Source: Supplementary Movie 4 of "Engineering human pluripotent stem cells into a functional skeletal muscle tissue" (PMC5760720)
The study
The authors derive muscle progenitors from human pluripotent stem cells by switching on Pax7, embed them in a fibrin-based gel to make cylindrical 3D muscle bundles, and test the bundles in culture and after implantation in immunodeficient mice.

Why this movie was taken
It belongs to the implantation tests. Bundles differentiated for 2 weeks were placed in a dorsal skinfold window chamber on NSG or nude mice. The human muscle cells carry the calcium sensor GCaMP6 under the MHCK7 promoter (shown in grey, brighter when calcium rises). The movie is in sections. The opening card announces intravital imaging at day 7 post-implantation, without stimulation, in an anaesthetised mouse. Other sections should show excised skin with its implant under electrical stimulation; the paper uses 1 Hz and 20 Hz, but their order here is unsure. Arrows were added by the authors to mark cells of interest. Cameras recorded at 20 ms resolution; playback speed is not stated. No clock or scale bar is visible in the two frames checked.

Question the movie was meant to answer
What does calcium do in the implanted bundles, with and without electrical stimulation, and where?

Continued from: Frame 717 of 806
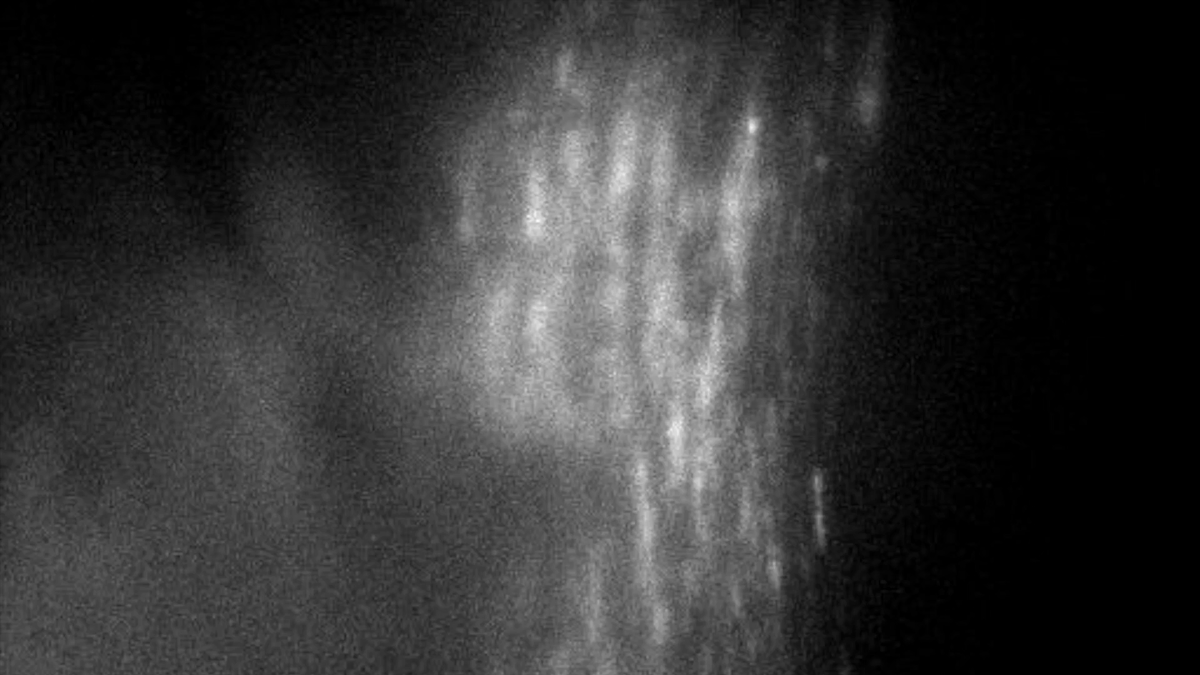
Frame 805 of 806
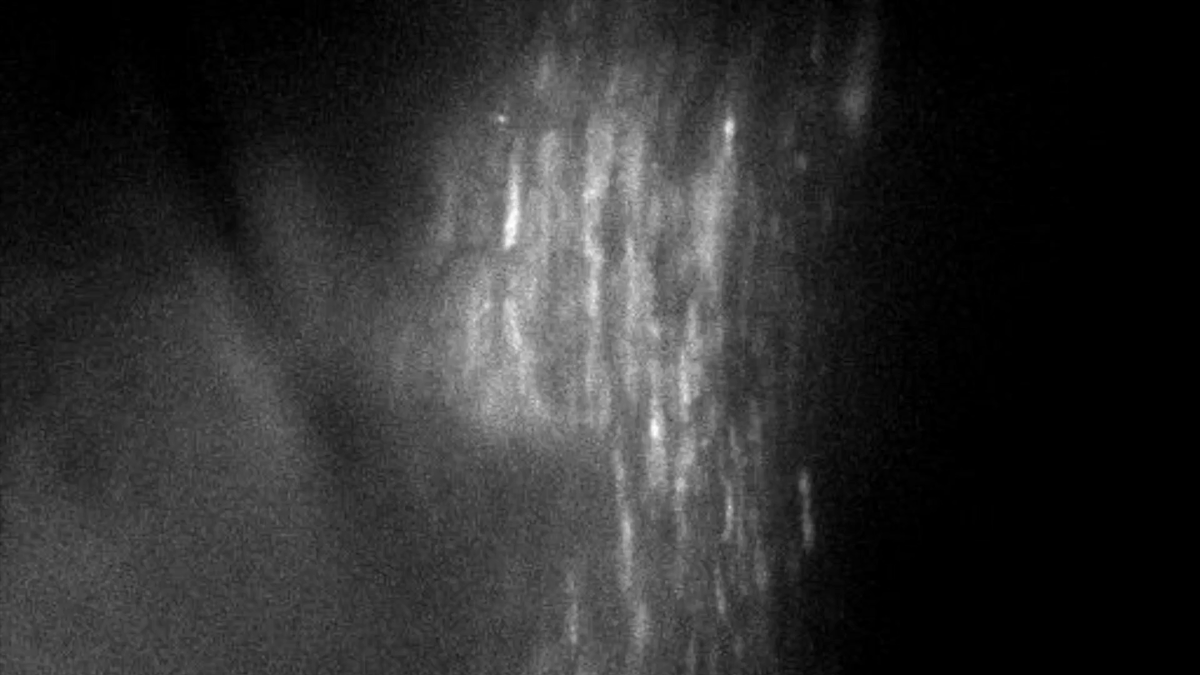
The grafted myotubes sum their calcium releases into a large shared rise, the build-up the earlier notes set as the test for 20 Hz. Signal climbs steeply, then more slowly, until light from the bundle has about doubled, roughly seven times the rise after a 1 Hz pulse. RyR1 is probably reopening before SERCA can clear the previous pulse. Display saturation clips the brightest central fibres, but dimmer ones keep rising to the end, so there is no sign of failing excitation or store depletion. GCaMP6's slow decay would hide any pulse-by-pulse ripple.

The bundle stays displaced for about forty movie frames instead of springing back, which fits a fused, tetanus-like contraction, although host muscle may contribute. Its return and the calcium fall begin within the same two frames, probably because the train has ended. Position recovers within a few frames, whereas signal takes about fourteen to fall by half and ends still about 14% above rest, roughly the height of a whole 1 Hz transient. Clearance therefore works but is incomplete here.

The wide fibre on the opposite side responds strongly and is clearly excitable. The lone edge fibre changes little, as does the neighbouring tissue beyond scattered light, so the release is concentrated in the graft.

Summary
Human myotubes carrying GCaMP6 survived implantation, kept much of their alignment and still cycled calcium. At day 7 in the anaesthetised mouse (frames 91–211), three marked fibres brightened unprompted and out of step: the deep upper one first, then the lower, then the left-edge fibre. This suggests intrinsic instability in electrically separate fibres. Frames 213–333 replay the same clip, so each fibre is known to have fired once.

At day 15, in excised tissue after the 1 Hz card (from frame 427), two jolts came fifty movie frames apart (433 and 483), and light from the bundle rose about 15% each time. One broad fibre gained a quarter to a third and most others about a tenth; all then faded in sharp focus. Abrupt RyR1 release followed by slower SERCA clearance probably explains this, with GCaMP6 decay lengthening the fall. The jolts at 523 and 573 replay these two.

In the 20 Hz section the fibres rested from 689, moved at about 715, and built a shared signal about twice their resting level by 755 while the bundle stayed displaced, as summed release and a fused contraction would predict. Signal then fell, ending about 14% above rest at 805.

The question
The movie answers the question partly, though its main pattern is clear. Without stimulation, calcium rises in individual fibres at different times (91–211). With stimulation, fibres within the graft respond together: two uneven transients at 1 Hz (433–507) and a rise roughly seven times larger at 20 Hz (715–805), in which nearly all visible fibres take part. Neighbouring tissue changes little, but host cells lack the sensor, so their calcium is invisible.

Because the day 7 and 1 Hz clips are replayed, repeated spontaneous firing is not shown, and pacing is followed for only two pulses and one 20 Hz train. No pulse marks or clock confirm one-to-one following, and GCaMP6 cannot resolve 50 ms pulses. Frame 425, after the 1 Hz card, is a stray day 7 image. Age and preparation change along with stimulation, so the day 7 and day 15 sections are not a controlled comparison.

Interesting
At 1 Hz one broad fibre dominated, while the wide fibre on the bundle's opposite side rose only about 8% but responded strongly at 20 Hz. Fibres may differ in excitability, clearance or sensor content, and scatter blurs their signals. I am fairly confident of the difference but not its cause; a frequency and voltage series, with a ratiometric dye and Cav1.1 and RyR1 staining, would help.

At the start of the 20 Hz section the shared rise was already twice a 1 Hz transient by frame 717, one or two pulses into the train if pulses come every 50 ms. Summation may begin at once, or this stimulus may recruit more fibres. I am unsure; single pulses given at the train's setting would test it.

Tissue displacement settled within about six frames at 1 Hz, while calcium signal lasted tens, and the shift was mainly across the fibres. Host skin muscle may therefore drive some movement, with the graft's own contraction slower or weaker. This is speculative; pacing the graft dissected free, pacing skin without it, or blocking myosin while imaging calcium could separate the contributions.

